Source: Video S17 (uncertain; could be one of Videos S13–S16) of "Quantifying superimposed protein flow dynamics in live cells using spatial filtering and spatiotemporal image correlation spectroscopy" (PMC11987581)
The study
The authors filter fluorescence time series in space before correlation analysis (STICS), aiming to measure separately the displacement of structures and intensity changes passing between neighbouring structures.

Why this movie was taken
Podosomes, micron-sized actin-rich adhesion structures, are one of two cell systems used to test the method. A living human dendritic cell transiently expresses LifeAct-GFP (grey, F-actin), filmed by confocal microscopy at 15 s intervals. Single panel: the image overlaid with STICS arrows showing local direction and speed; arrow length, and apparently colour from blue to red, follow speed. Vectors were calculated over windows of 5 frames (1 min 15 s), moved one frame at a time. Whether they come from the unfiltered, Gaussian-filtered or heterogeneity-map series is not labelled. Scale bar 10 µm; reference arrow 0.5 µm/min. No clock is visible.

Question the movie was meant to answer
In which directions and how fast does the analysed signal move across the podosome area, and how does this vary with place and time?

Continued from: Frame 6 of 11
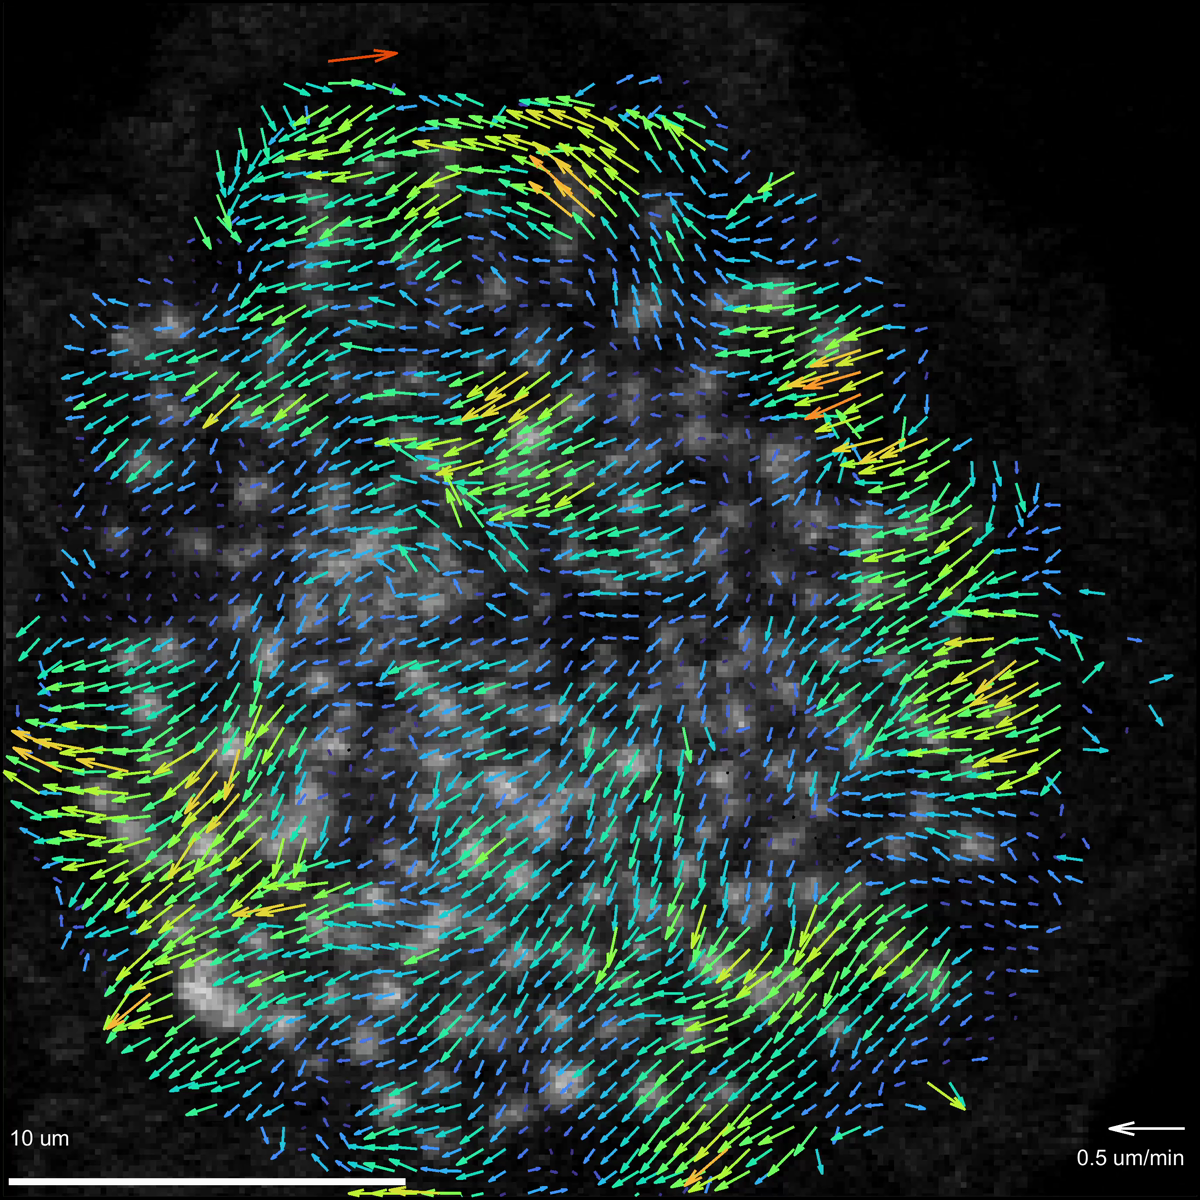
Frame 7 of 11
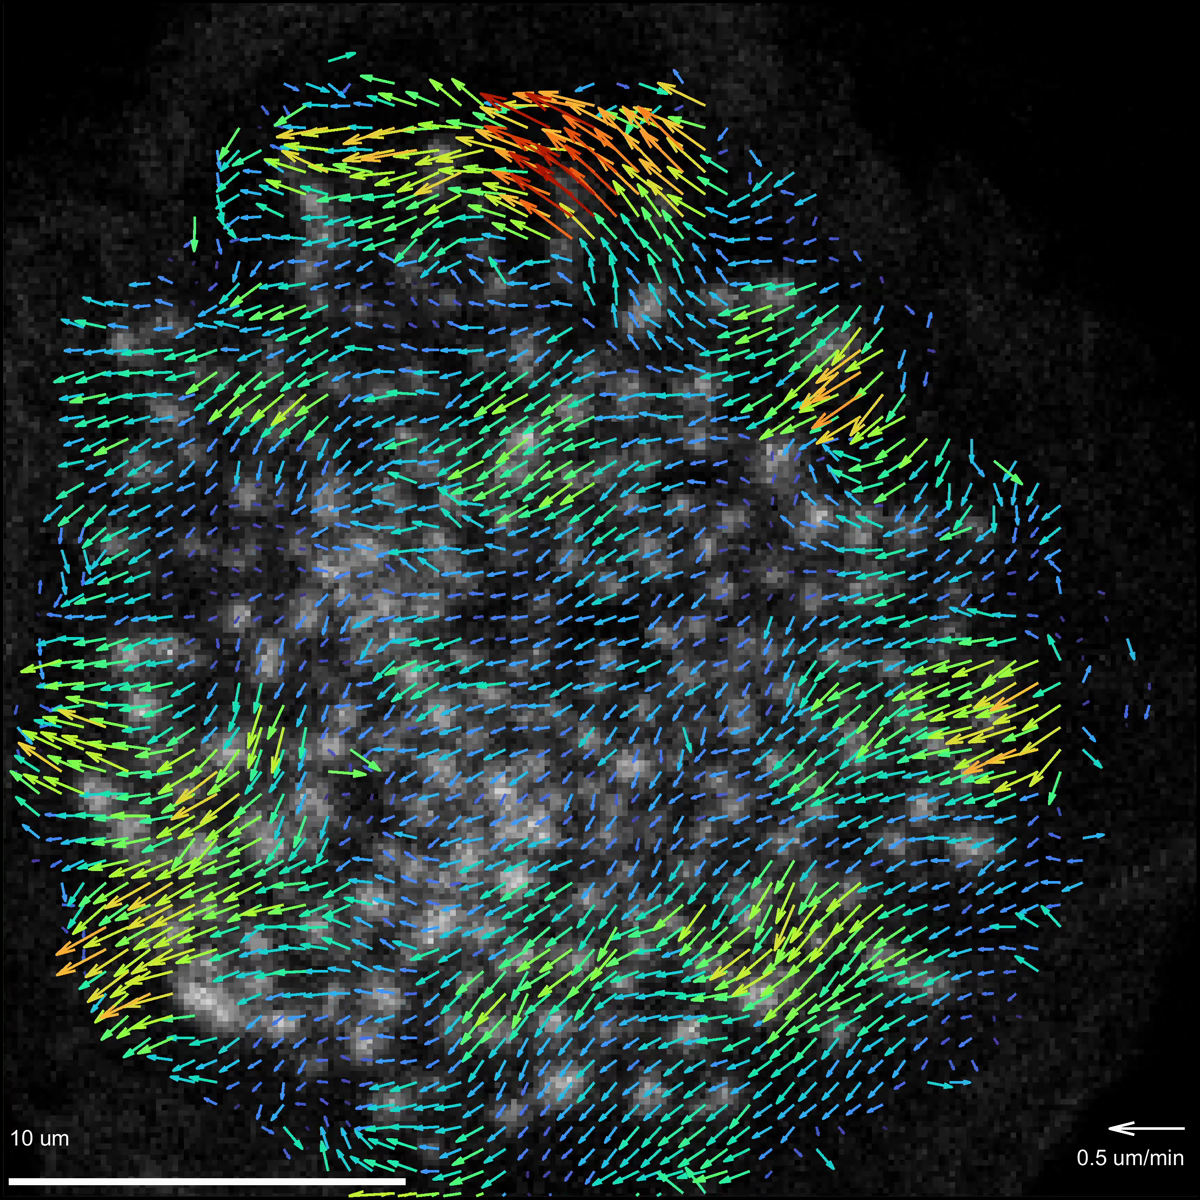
The podosome network's flow reaches its most uniform direction so far: fewer than one vector in ten runs against it, and inward flank, centre and outward flank all share it. The cores still shift the same way, at about 0.1 µm/min on average, so much of this is bodily displacement.

Speed stays uneven within that common direction. Along the sparse edge, the fast stream doubles in area and climbs from about 0.32 to 0.37 µm/min, with peaks near 0.5, while much of the dense centre stays near 0.1-0.2. Closely linked cores may restrain one another while marginal ones yield to tension. F-actin is faint beneath the fast patch, though, so a fading weak structure entering or leaving the window could also produce this rise.

The interior stream slows to roughly 0.25 µm/min, and the spot beneath it, still bright, no longer gains F-actin. This fits my suggestion that actin gain had inflated its speed. Beside a gap next to the outward flank, two vectors point against the drift, more likely from local turnover or noise than from podosomes reversing.

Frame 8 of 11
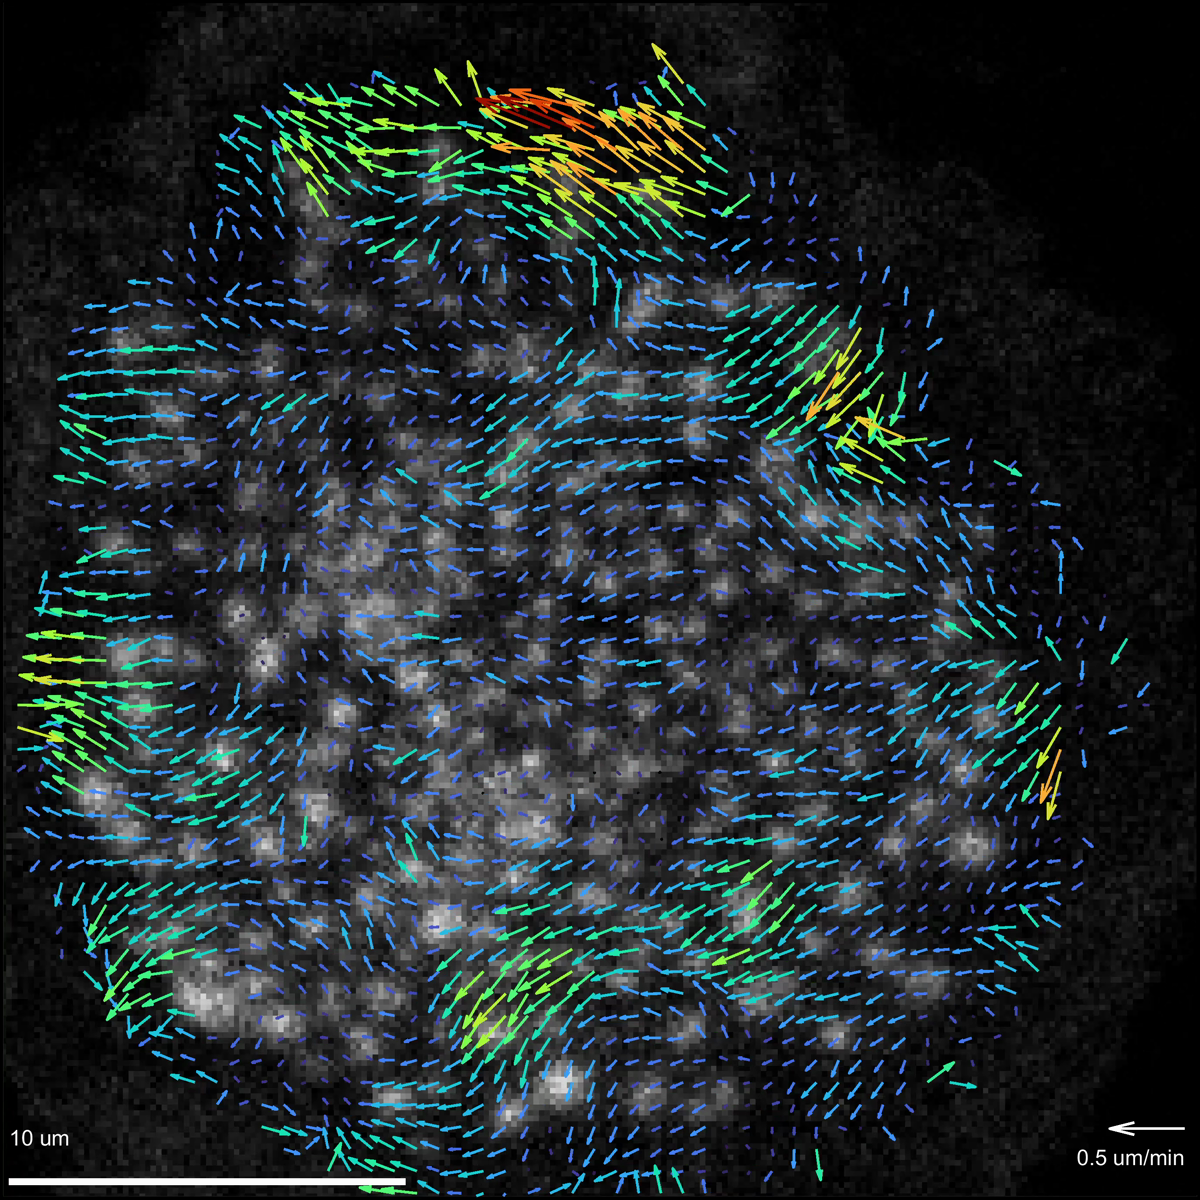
The podosome network loses about a third of its shared drift, though many vectors keep a weaker version of it. The fastest part of the inward flank falls from about 0.3 to below 0.25 µm/min, the outward flank shrinks to one patch near the margin, and some central vectors approach zero or turn.

Dense, linked cores slowing together fits an easing of actomyosin tension, and their own mean displacement slows too, from about 0.1 to 0.06 µm/min. The drift was not a single jolt of cell or stage: the cores shifted the same way over three successive 15 s intervals, by roughly 0.03, 0.04 and 0.02 µm. A slow drift of cell or stage is still possible.

A common drift cannot explain the sparse upper margin, which still runs at about 0.35 µm/min, with peaks near 0.5, over faint F-actin, nor the stream beside the indentation. Those remain local, through uneven tension, turnover or noise. Many cores also look sharper, but total F-actin signal barely changes, so a slight change of focus or image quality is likelier than general actin gain.

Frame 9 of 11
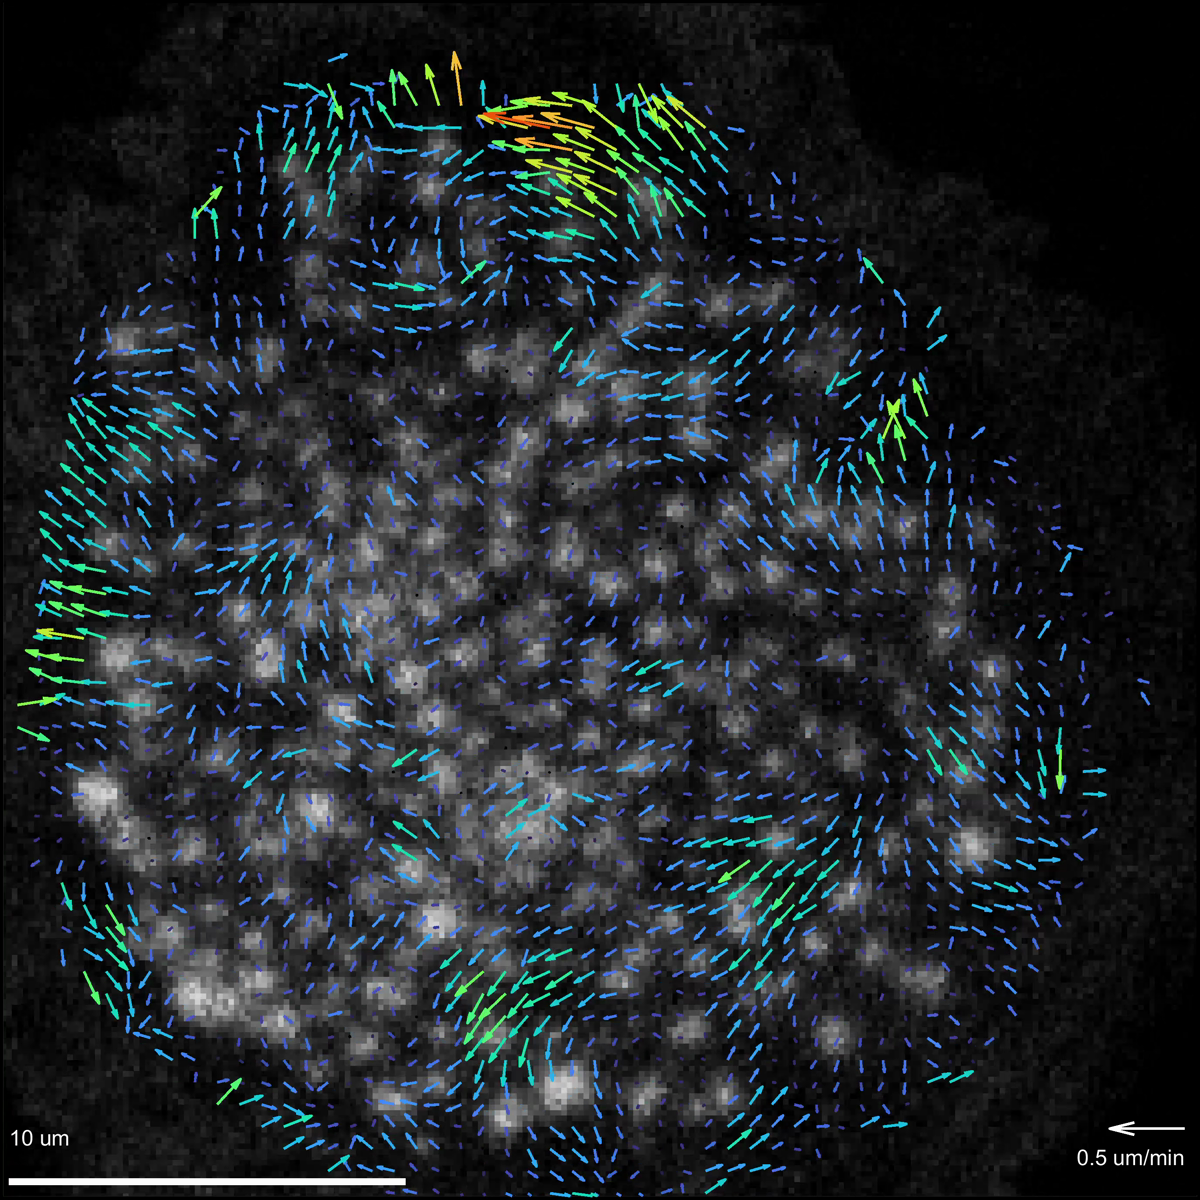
The podosome network has now lost its shared drift and moves as separate local patches. Much of the centre is below 0.1 µm/min, and part of the former inward flank now points outward at about 0.1-0.2 µm/min. Its neighbour above runs along the margin instead. The cores' mean displacement over this window is indistinguishable from zero, so the common motion itself has stopped, exposing weaker local motion. Easing actomyosin tension, or an end to slow cell or stage drift, would both fit.

Local flow outlasts the drift. Two interior streams persist at roughly 0.2 µm/min, as does the sparse upper margin at about 0.3, with a peak above 0.4, so these need a local cause, such as uneven tension or turnover. On the outward side, one bright core loses about a quarter of its F-actin as the stream over it breaks up, which fits actin loss contributing to that signal. A brighter core nearer the edge gains some F-actin and keeps its position while its vectors fall almost to zero.

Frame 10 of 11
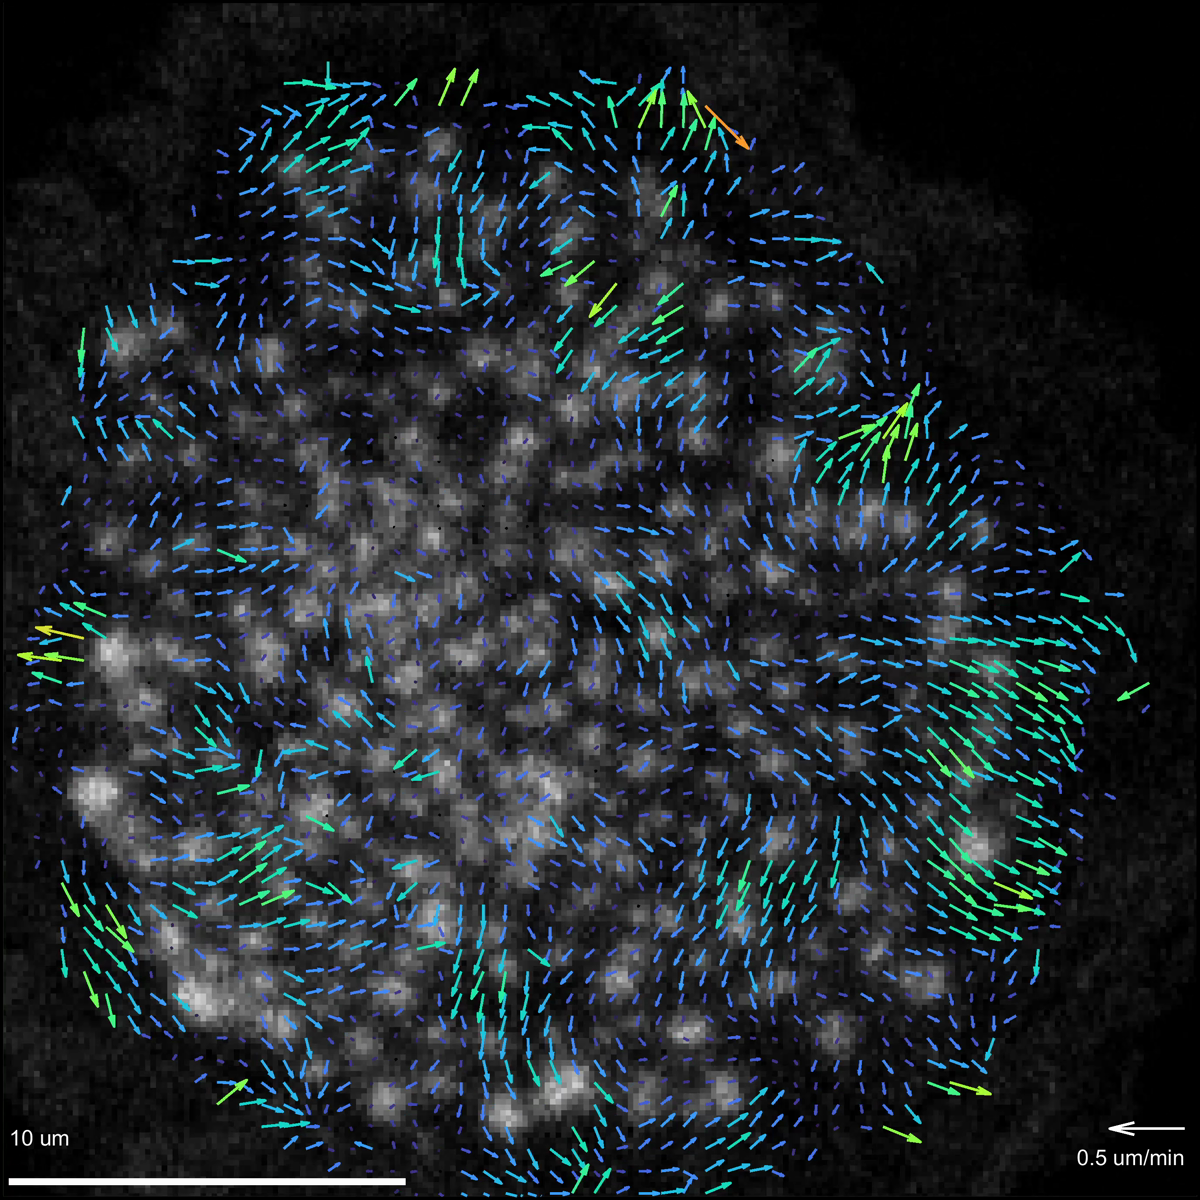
The podosome network partly reverses its flow. The former inward flank now points outward across a broad area at about 0.15-0.25 µm/min, while patches on the opposite side that were slow or outward-moving turn inward at up to about 0.25. The interior streams and the one at the indentation turn in different senses, but each gains the same component toward the former inward flank. A small common displacement would do this, and the cores do shift that way, at about 0.04 µm/min on average. It could be recoil of the actomyosin-linked network or a shift of the cell or stage. The reversal is incomplete: much of the centre stays slow and one marginal patch still points outward as before, so local motion or turnover must also contribute.

The fast stream along the sparse upper margin breaks up, though its window shares four of five images with the last. I gave its persistence too much weight; weak, changing F-actin or noise now seems likelier than steady tension. In the interior, one bright core loses nearly a fifth of its F-actin.

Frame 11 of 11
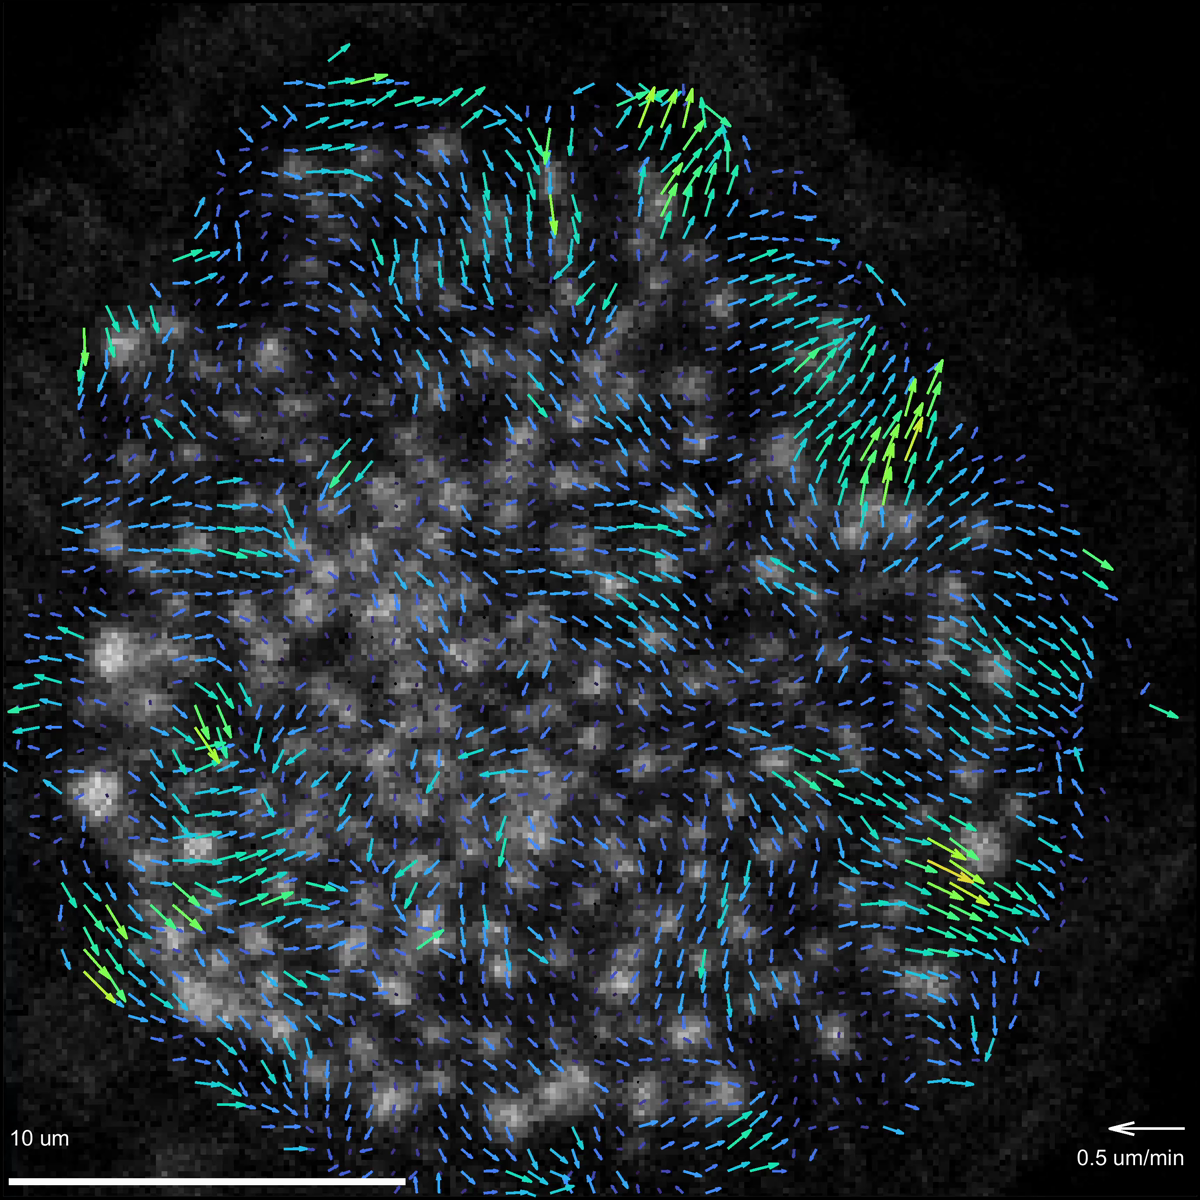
The podosome network's reversed flow spreads from its flanks into the upper interior. Slow or opposing vectors there now largely share one direction at about 0.1-0.2 µm/min, and the cores shift the same way at about 0.045 µm/min on average. This supports a small common displacement back toward the former inward flank, either recoil of actomyosin-linked cores or a cell or stage shift. It is not an exact reversal: its mean direction lies about 130° from the drift at its most uniform. Part of the dense centre stays near zero, and streams at the indentation and upper side margin run toward the edge at up to about 0.3.

The former inward flank keeps its outward flow, fastest, at about 0.3 µm/min, beside a bright core that has itself moved outward by roughly 0.15 µm over the last 30 s. Near the opposite edge, a bright core pair dims as the stream toward it weakens, consistent with F-actin turnover contributing, and the brighter of the two now shows two peaks. Both interior streams I had treated as persistent have weakened.

Overall, podosomes that can be followed throughout travel only about 0.2 µm net, less than their own width, while flow reorganises over about a minute.

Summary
The dendritic cell adheres through a dense podosome carpet about 28 µm across, reported by LifeAct-GFP. From other work, each core is branched actin that turns over, myosin IIA-decorated filaments link neighbours, and both actin polymerization and myosin activity support the flow (PMC5062568). The vectors can therefore mix bodily displacement with sequential actin gain and loss.

No clock is shown, but the background images are consecutive images of the authors' companion series, each the middle of its five-image window. At 15 s per image the movie spans 2.5 min. Early flow was slow and biased one way, inward on one flank and outward on the opposite one. It weakened near 0.5 min (frame 3), returned, and was fastest and most uniform at 1.25-1.5 min (frames 6-7). It had faded by 2 min (frame 9) and partly reversed at 2.25-2.5 min (frames 10-11).

Core positions followed the same course: their mean displacement rose to about 0.1 µm/min, stopped in frame 9 and then turned back. Cores followed throughout moved only about 0.2 µm net, while their F-actin typically varied 1.7-fold. The shared motion may come from tension in the linked network, but cell or stage drift is not excluded.

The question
The movie answers this largely. Signal moves mostly at 0.1-0.2 µm/min, with local streams of 0.3-0.4 and peaks near 0.5. Frames 1 and 4-8 share a cross-cluster direction that turns gradually, frame 9 has mostly slow, separate patches, and frames 10-11 run back across the cluster, about 130° from the drift at its most uniform. The dense centre is usually slower than the edge and the fastest patches are mostly marginal, though frames 5-6 show a fast interior stream too. Flow reorganises over about a minute.

The shared part of the flow reports moving podosomes: core displacements match the mean arrows in direction, at roughly 70% of their size. Local agreement is only partial, so actin turnover and noise contribute there. Many of the fastest arrows lie over weak signal with few cores to check them. The filtering is unlabelled, but the speeds fit unfiltered or heterogeneity-map images better than strongly Gaussian-filtered ones. No reliable drift reference is visible, because the surrounding lamella is itself moving.

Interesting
1. The shared displacement turns back (frames 6, 9, 11), in the cores as well as the arrows. The podosome network might relax or recoil as tension changes. Confidence is high for the turn, low for the cause, because drift would look similar. Substrate-bound beads, with and without blebbistatin, would separate them.

2. Brighter cores concentrate in the outer zone late in the movie. Of the 20 brightest, 5-9 lie within 4 µm of the edge in frames 1-9, but 14 do in frame 11. Two compact cores on one flank brighten about 1.7- and 2-fold between frames 5 and 11; one had been nearly as bright in frame 2, as in an oscillation. Podosome intensity oscillations coordinated in waves are known from other work (PMC10202956), so a wave reaching the edge is one possibility, and larger outer cores another. Confidence is moderate for the pattern, low for the cause, since focus may contribute. Longer z-stack tracking of core intensity, with vinculin and myosin IIA labelled, would test this.

3. Two neighbouring bright cores near the margin keep a clear gap, but the brighter one, single in frame 9, shows two peaks in frame 11. It could be splitting, or a new core could be growing beside it. Confidence is moderate for the two peaks, low for the cause. Faster super-resolution imaging with a core marker and a ring marker would show whether one ring divides.

